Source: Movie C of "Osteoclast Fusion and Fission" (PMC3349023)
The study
Osteoclasts are the large multinucleated cells that resorb bone; they are known to form when mononuclear precursors of the monocyte lineage fuse. The authors film osteoclasts made in vitro from mouse bone marrow, and native osteoclasts isolated from rabbit bone, for several days.

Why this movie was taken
It follows the mouse cultures. Bone marrow cells from the tibiae of 6-week-old C57BL/6J mice were grown for 3 days with M-CSF and RANKL, the cytokines that drive osteoclast formation; the medium was then refreshed and filming began. The culture holds mononuclear cells and multinucleated osteoclasts. It is a single field in phase contrast (×40 objective, 37 °C, 5 % CO2), with no stain or fluorescent marker. Imaging lasted 68 h in all; the printed clock in this file runs from 00:00 to 19:14 (h:min) over 231 frames, about 5 min apart. The number after "Tmp" is temperature. No scale bar is shown.

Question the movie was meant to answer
What happens to multinucleated osteoclasts over time, in shape, size and number, and how do they interact with neighbouring cells?

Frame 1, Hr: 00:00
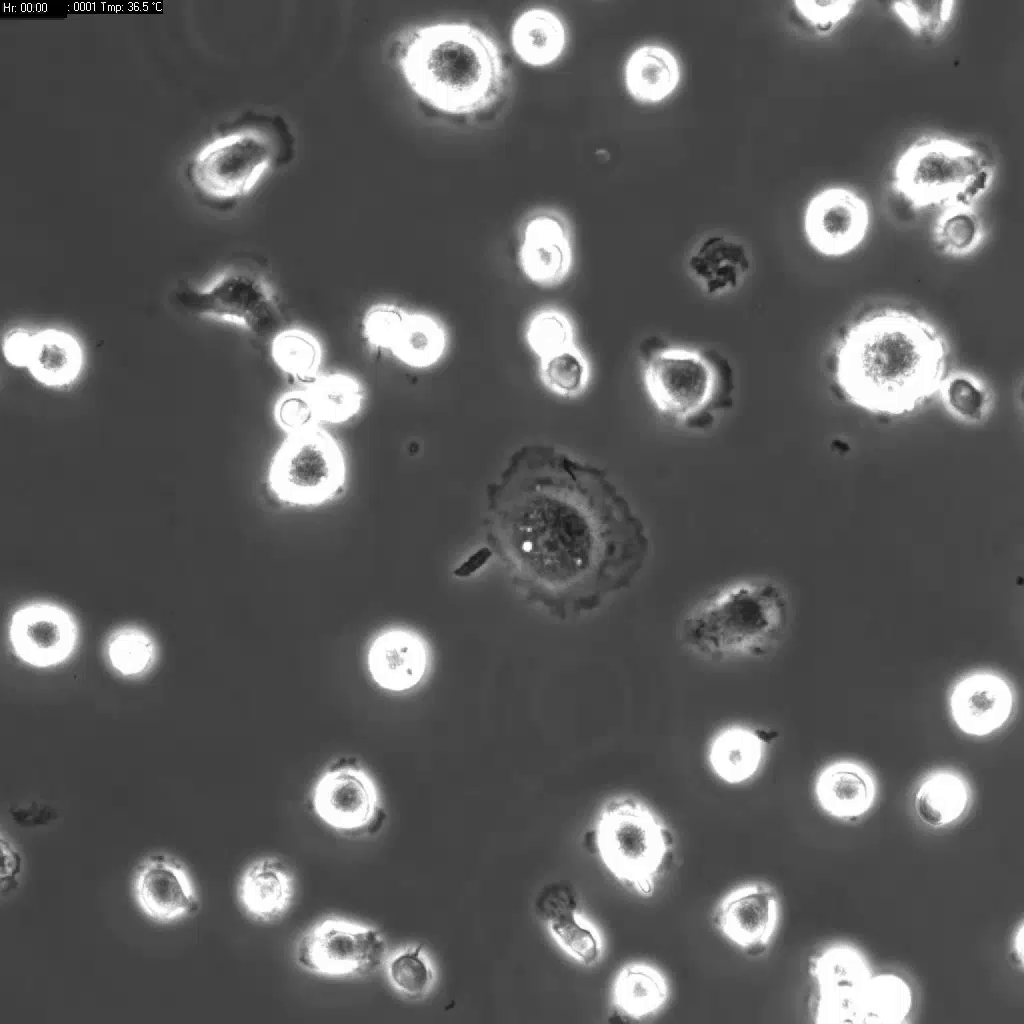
This culture catches the monocyte-to-osteoclast lineage partway through differentiation. M-CSF keeps the marrow precursors alive and proliferating, and RANKL switches on the osteoclast program through NFATc1, including fusion proteins such as DC-STAMP. In other work, precursors migrate, adhere and merge membranes into multinucleated cells, which attach through podosomes and spread thinly on glass or plastic. The film asks what happens to such cells afterwards: whether they keep growing by fusion, die, or change shape, size and number in some other way, and how their neighbours take part.

At the start the population is sparse and mixed. Most cells are rounded and weakly spread, so their thickness gives them strong phase halos; the medium change just before filming may have contributed. Several larger ones have a granular centre and a narrow ruffled skirt, suggesting they are adhering and beginning to spread. One cell in mid-field is already flat, with a broad, scalloped lamella around a granular, vesicle-rich centre. It is a candidate osteoclast, but its nuclei cannot be counted here, so size alone does not prove multinucleation. An elongated cell nearly reaches a chain of rounded cells, and other cells sit in pairs. These contacts could precede fusion, follow division or be simple adhesion; one frame cannot tell.

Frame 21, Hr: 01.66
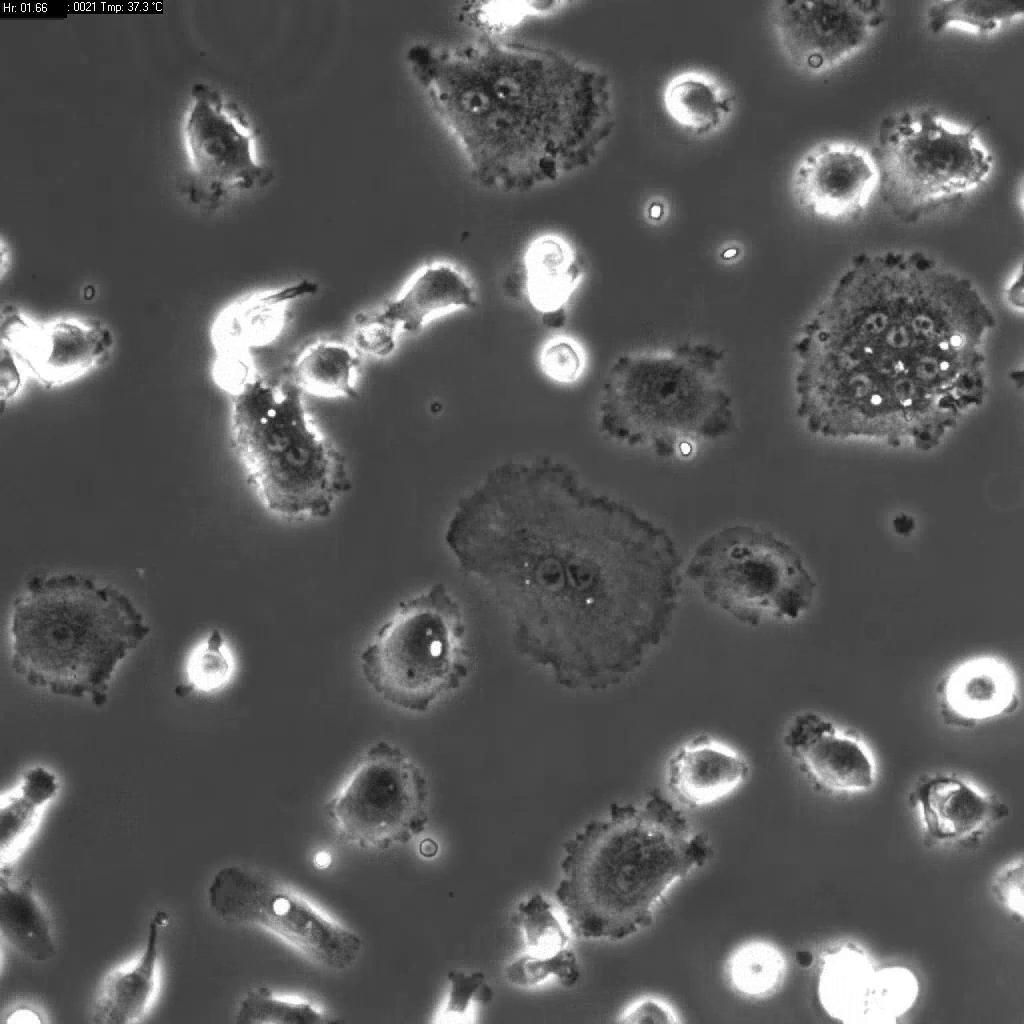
The culture is re-adhering: within about 100 minutes most rounded cells flatten onto the substrate and extend scalloped lamellae, with much of the spreading in the larger cells done in the first hour. Integrin attachment and Arp2/3-driven actin assembly, with podosomes in osteoclasts, probably power this, as the cells recover from the medium change and cooling.

Flattening also exposes the nuclei. The large rounded cell on the right now shows at least seven, each with nucleoli, among bright vesicles or droplets. No neighbour is seen merging into it while it spreads, so it was almost certainly multinucleated already. The mid-field cell has two nuclei, which makes it a small osteoclast, and the upper large cell has at least two. Spread area is therefore a poor guide to nuclear number: the flattest cell at the start was not the most nucleated.

The mid-field osteoclast pushes out and withdraws lobes, reaching its neighbour, yet both remain separate. The elongated cell joins the chain and contracts against it, again without clear fusion.

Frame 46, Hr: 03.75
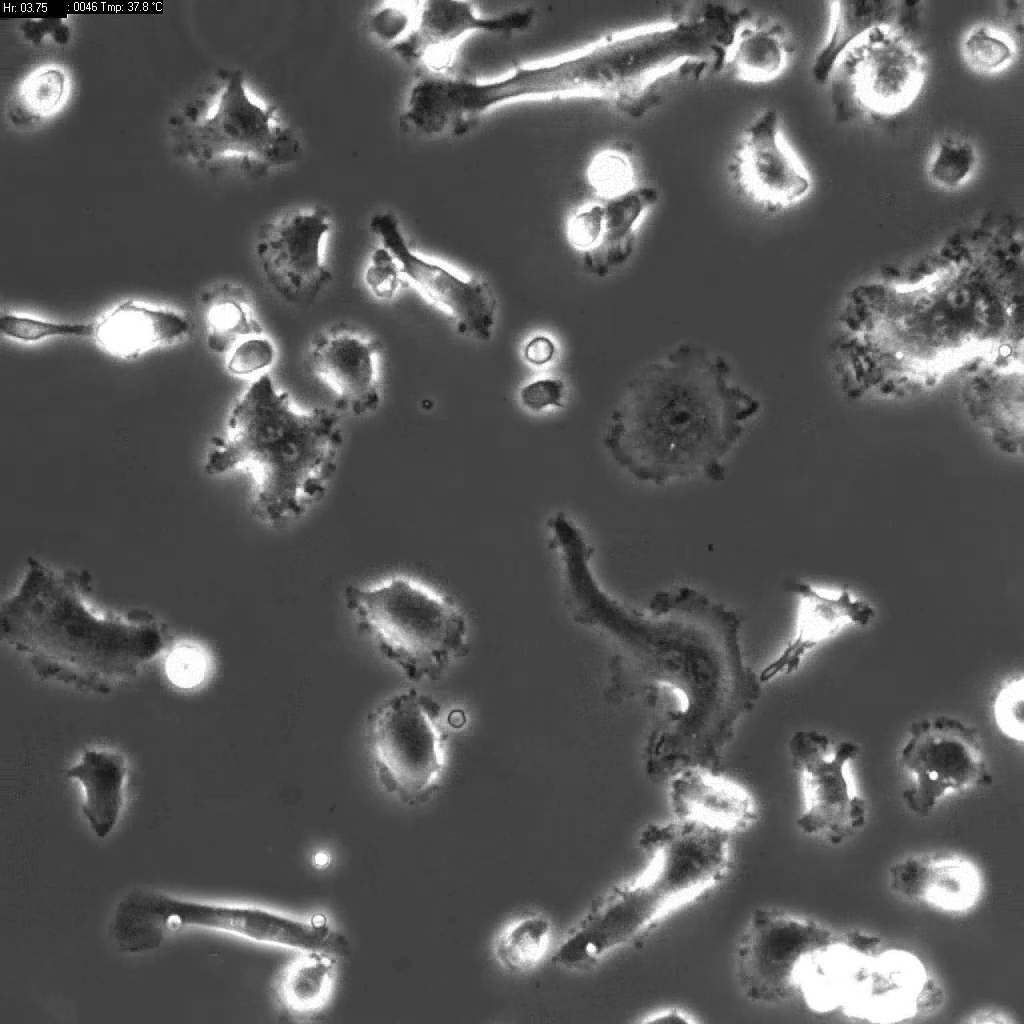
The osteoclasts have gone from spreading to pulling themselves out of shape, so the flat disc was a transient state. The upper osteoclast stretches first, within about an hour, into a strap with ruffling ends. The mid-field one does most of its reshaping in the last 40 minutes, sending out a long arm while its sides draw in and its two nuclei crowd together. Probably Rac-driven actin protrudes at opposing ends while RhoA and myosin II contract the flanks between adhesions. Both remain continuous cells.

A small rounded cell approaches the mid-field osteoclast and over the last 15 minutes or so presses against its lower margin. Its bright halo still separates the two, while the elongated cell below reaches toward it from the other side. This is contact, not yet fusion.

The seven-nucleus osteoclast crawls against a neighbour at the field edge, where their boundary is too blurred to judge fusion. Elsewhere contact is brief: the mid-field cell's small neighbour touches it, then stretches away, and the cell that joined the chain has left it, so that was transient adhesion.

A small rounded cell becomes two smaller ones within about 40 minutes, most likely by mitosis, consistent with M-CSF-supported proliferation of mononuclear precursors.

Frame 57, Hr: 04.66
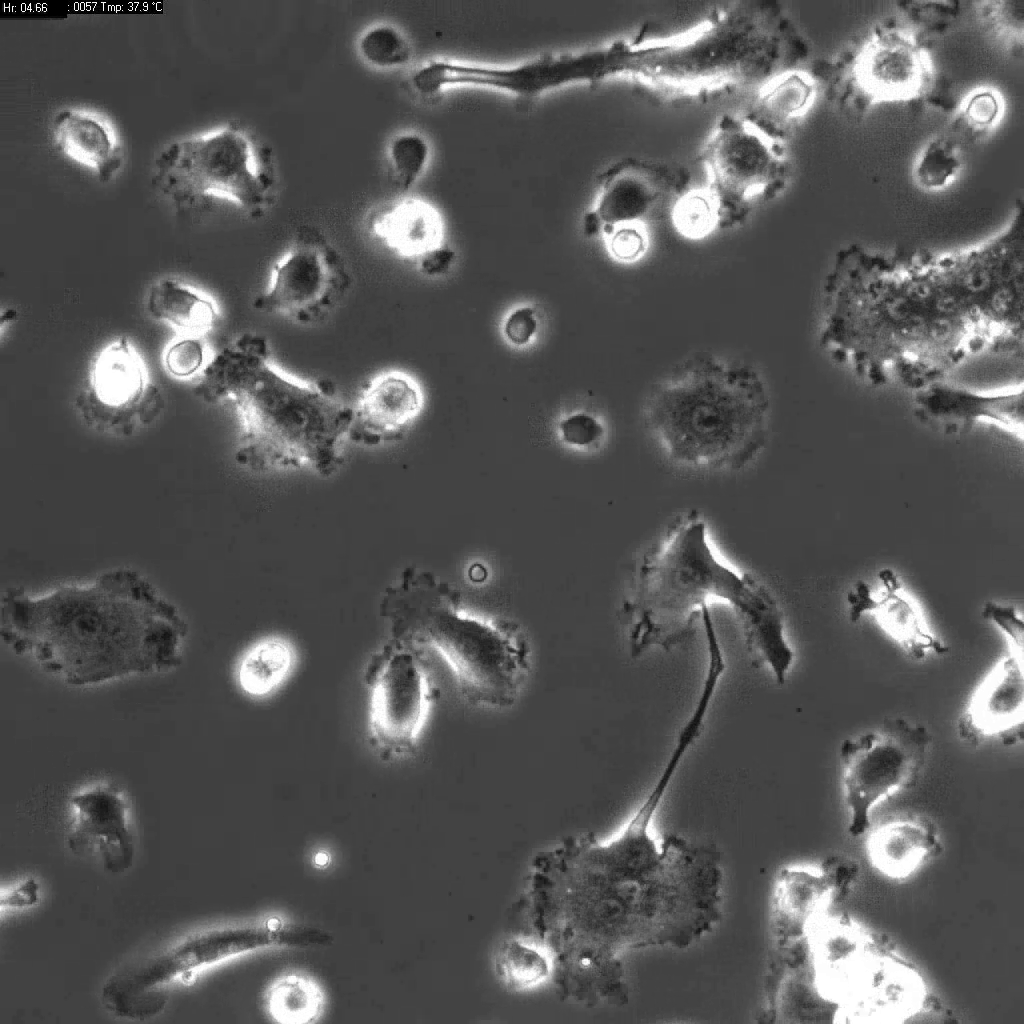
The mid-field osteoclast joins the small rounded cell below it and is then drawn away from it on a tether. The small cell loses its halo within about 10 minutes of pressing on the lower margin and flattens into a sheet that looks continuous with the osteoclast: probable fusion, though tight overlap is possible. A waist forms at that junction at once, as the long arm retracts, and over the next half hour thins to a strand while the ends move apart, probably under opposing traction from ruffling lamellae. The osteoclast's two nuclei stay above the waist. The lower mass is therefore mainly the newcomer, and this is weak evidence for an osteoclast dividing its own nuclei. The strand is still intact.

The newcomer then meets the elongated cell beneath, their border disappears, and one broad sheet spreads, probably a second fusion. Two nucleolated nuclei are already visible in the elongated cell before that border goes, so they did not come down the tether.

The upper osteoclast polarises, with a thinning tail behind one ruffling end. The seven-nucleus cell re-spreads, and a gap now partly separates it from its neighbour, which argues against complete fusion there.

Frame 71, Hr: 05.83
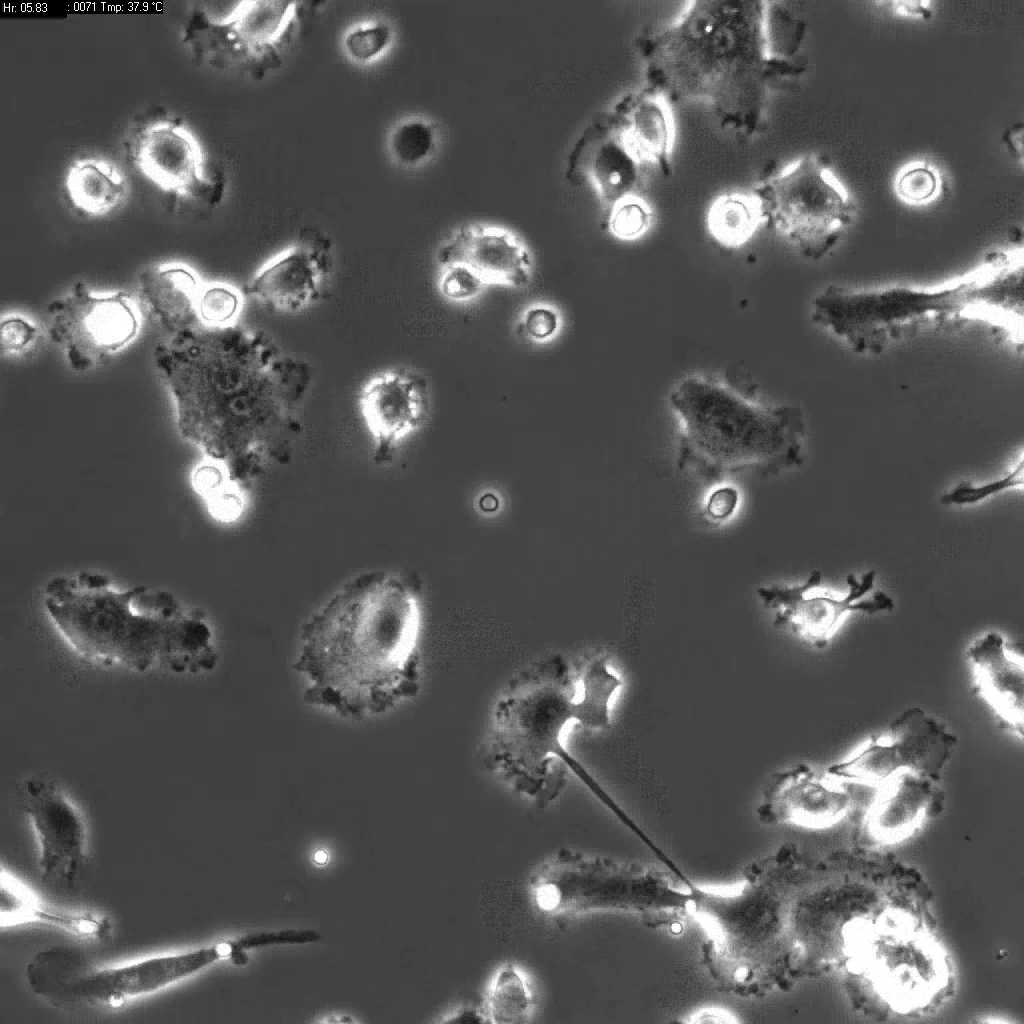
The mid-field bridge persists: for another 70 minutes the tether holds, so the two masses still look physically linked. The upper mass forks, touches an elongated neighbour on its left without merging, and partly funnels its body down the strand, thickening its upper end. It then pulls aside, leaving the strand thin and straight, which suggests tension from actomyosin contraction or continued traction at both ends.

That elongated neighbour instead probably fuses with the small rounder cell beside it. It draws its body onto the rounder cell within about 15 minutes, first as a bright mound on its edge, and by the end a single outline encloses both and neither has left. Each looked mononuclear, so this would be precursor-to-precursor fusion; one cell lying over the other is not yet excluded.

The lower mass stretches sideways and pushes into the flat cell beneath the bright cluster. Their border becomes hard to follow, but a faint arc remains, so fusion is only possible.

A rounded cell divides early on, and its weakly attached daughters rest against a flat osteoclast with two nuclei for nearly an hour without merging, so contact alone does not bring prompt fusion.

The upper osteoclast retracts its tail and re-spreads, showing that polarity is reversible. The seven-nucleus cell narrows to an arm at the field edge.

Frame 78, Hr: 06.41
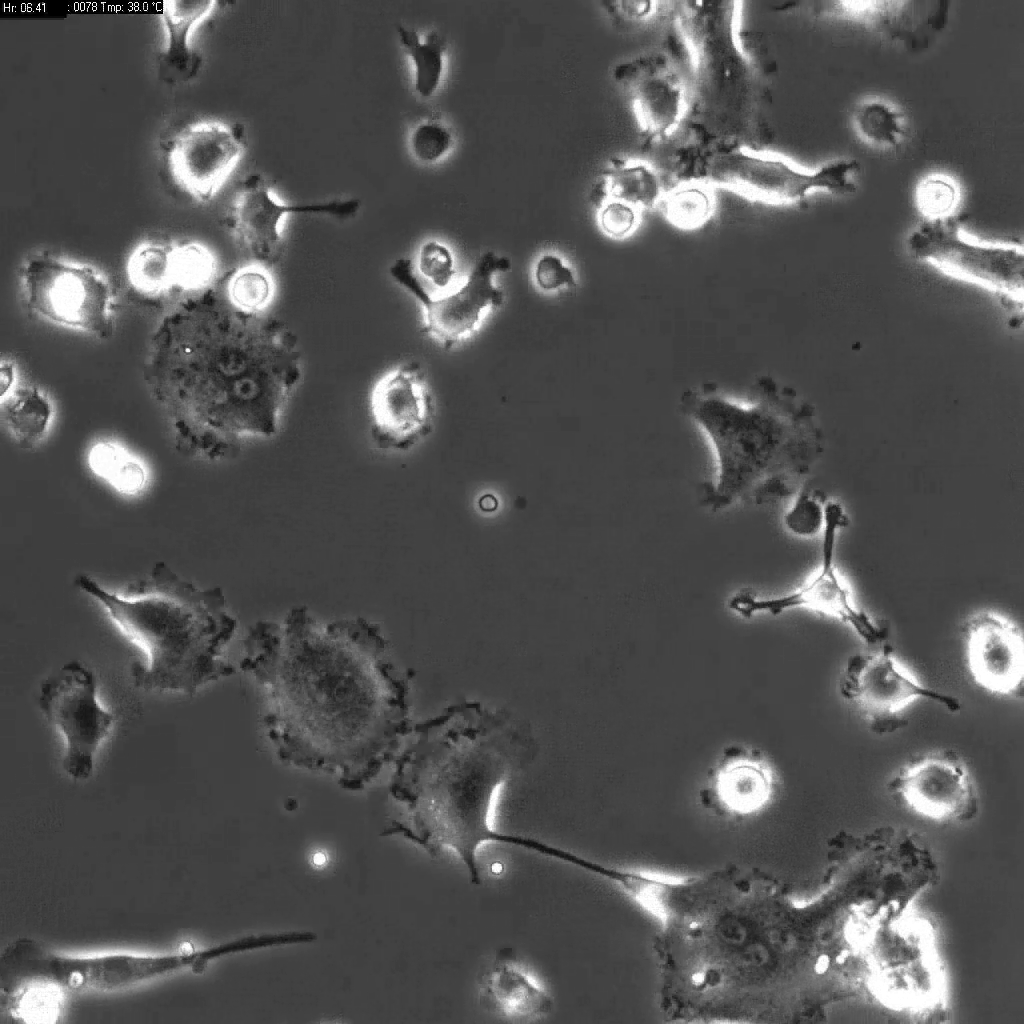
The mid-field bridge does not look about to part. Over 35 minutes the upper mass folds, then crawls toward the rounder flat cell beside it, while the tether shortens, briefly thickens and pivots without breaking. The lower mass withdraws its side arm, and its tissue tapers into the strand. Cytoplasm and membrane may still pass between the masses, driven by actomyosin contraction against the crawling end.

The lower sheet now shows three nucleolated nuclei, and the arc separating it from the flat cell under the bright cluster has faded. Two such nuclei were present in the elongated cell that joined earlier, so the third probably came from the small cell or from the flat one. That favours fusion over gain of nuclei through the tether, though overlap is still possible.

The rounder cell formed from two precursors spreads as a single flat sheet, and nothing separates from it, which supports their fusion. Contact again fails to ensure fusion elsewhere: three flat cells now touch edge to edge with distinct ruffled margins, and the two daughters resting on the binucleate osteoclast leave it, still paired. A small mononuclear cell nearby retracts one process and extends another on its opposite side, rapidly reversing polarity.

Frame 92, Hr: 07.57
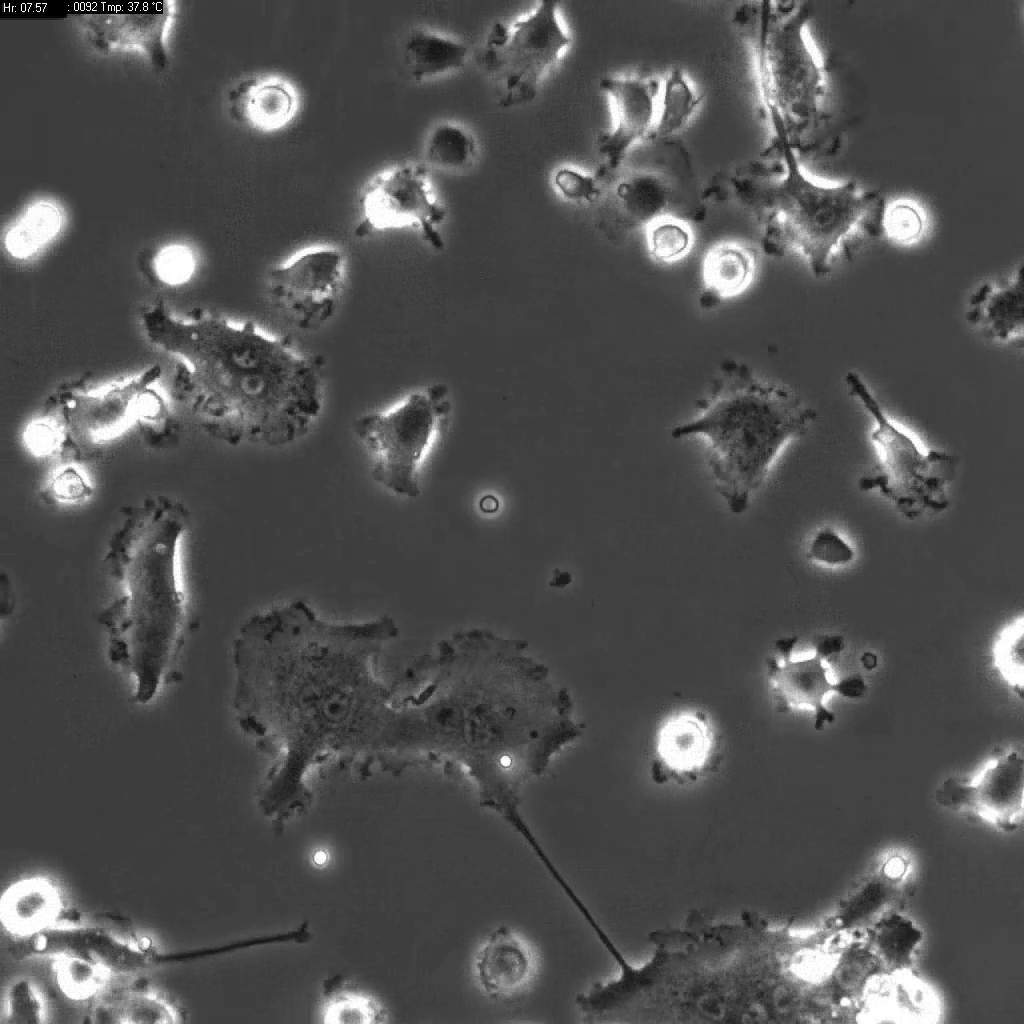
The mid-field osteoclast is probably fusing with the rounder flat cell beside it while its other end stays tethered. Their ruffled borders meet, and over about 25 minutes a narrow cytoplasmic neck appears and then broadens until they form one sheet with only a cleft between the lobes. Each lobe contains about two nuclei, so the osteoclast's original pair seems not to have gone down the tether. Phase contrast cannot exclude tight overlap, but the vanishing border and widening neck favour membrane merger. The third flat cell of that trio, marked by dark droplets, moves off separate, so one contact fused and the other did not.

The tether briefly carries a swelling, probably cytoplasm moving along it, then thins and straightens without breaking.

The osteoclast at the upper edge repeats the earlier sequence. A small elongated cell lying against its lower end loses its border within about 5 minutes, leaving a nucleus in the joined front. Over the next hour the body behind thins to a strand as that nucleated front crawls away past a neighbour. Here too the part being drawn out carries a nucleus where a newcomer joined.

The two-nucleus osteoclast on the left, pressed by a small cell for over half an hour, still shows two nuclei, so that prolonged contact brought no visible fusion.

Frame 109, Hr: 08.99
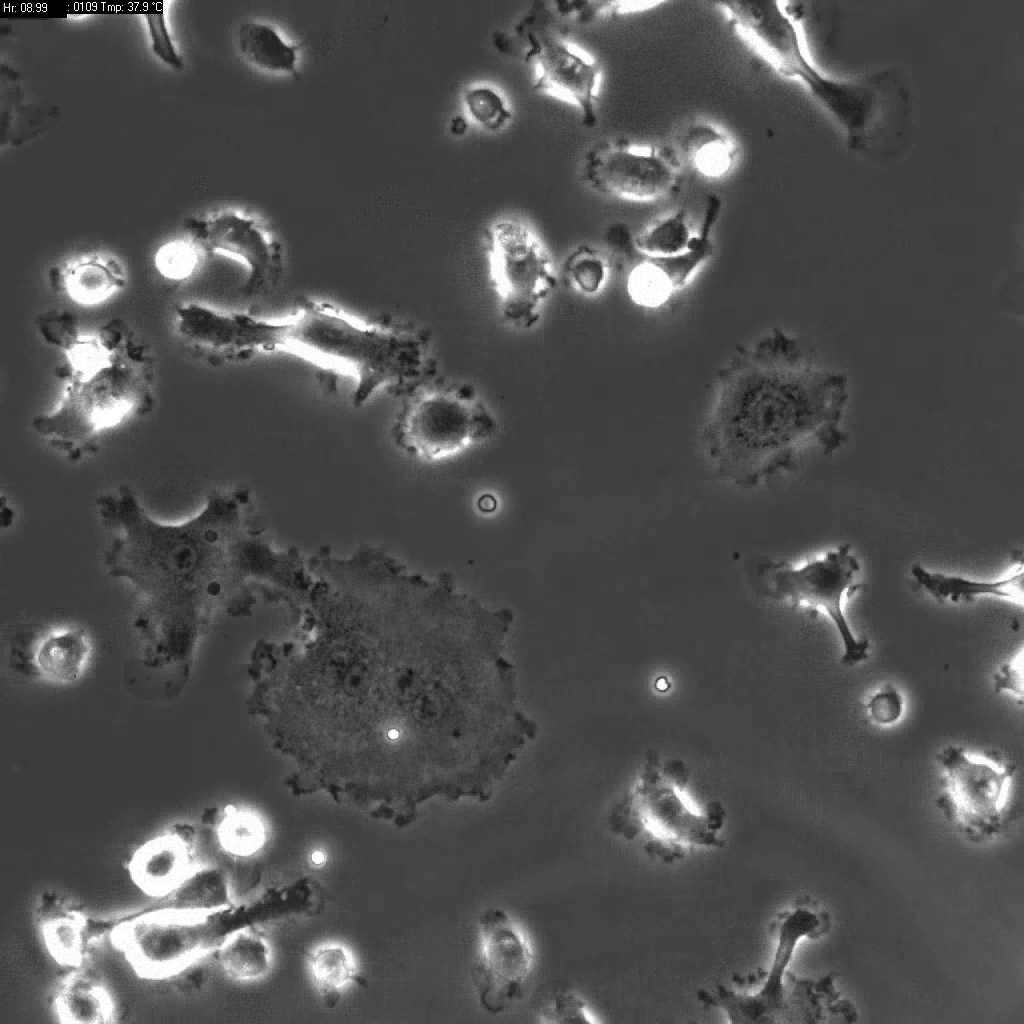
Both tethered osteoclasts part from their drawn-out ends, and the mid-field one consolidates what it has gained. Its tether, about three and a half hours old, snaps within one 5-minute step some 20 minutes in; the stub recoils into the osteoclast within about 10 minutes and the lower mass pulls back toward the field edge, as expected if the strand was under tension. The osteoclast keeps its own two nuclei and the lower mass leaves with nuclei traceable to its other partners. This is therefore closer to undoing a recent junction than to an osteoclast sharing out its nuclei. The upper strand breaks at about the same time, beside the neighbour it passes, freeing a small nucleated cell.

Released, the mid-field osteoclast withdraws its other arm and spreads into one broad scalloped disc. The cleft between its lobes vanishes and its nuclei gather centrally, strengthening the case for fusion, with actin and microtubules probably reorganising around a shared centre.

The elongated, droplet-bearing cell to its left then touches it, and a narrow neck persists for roughly 45 minutes. This could be another fusion beginning, but the neck has not widened.

The two-nucleus osteoclast stretches into a strap while a neighbour presses on it, then leaves, again without visible fusion.

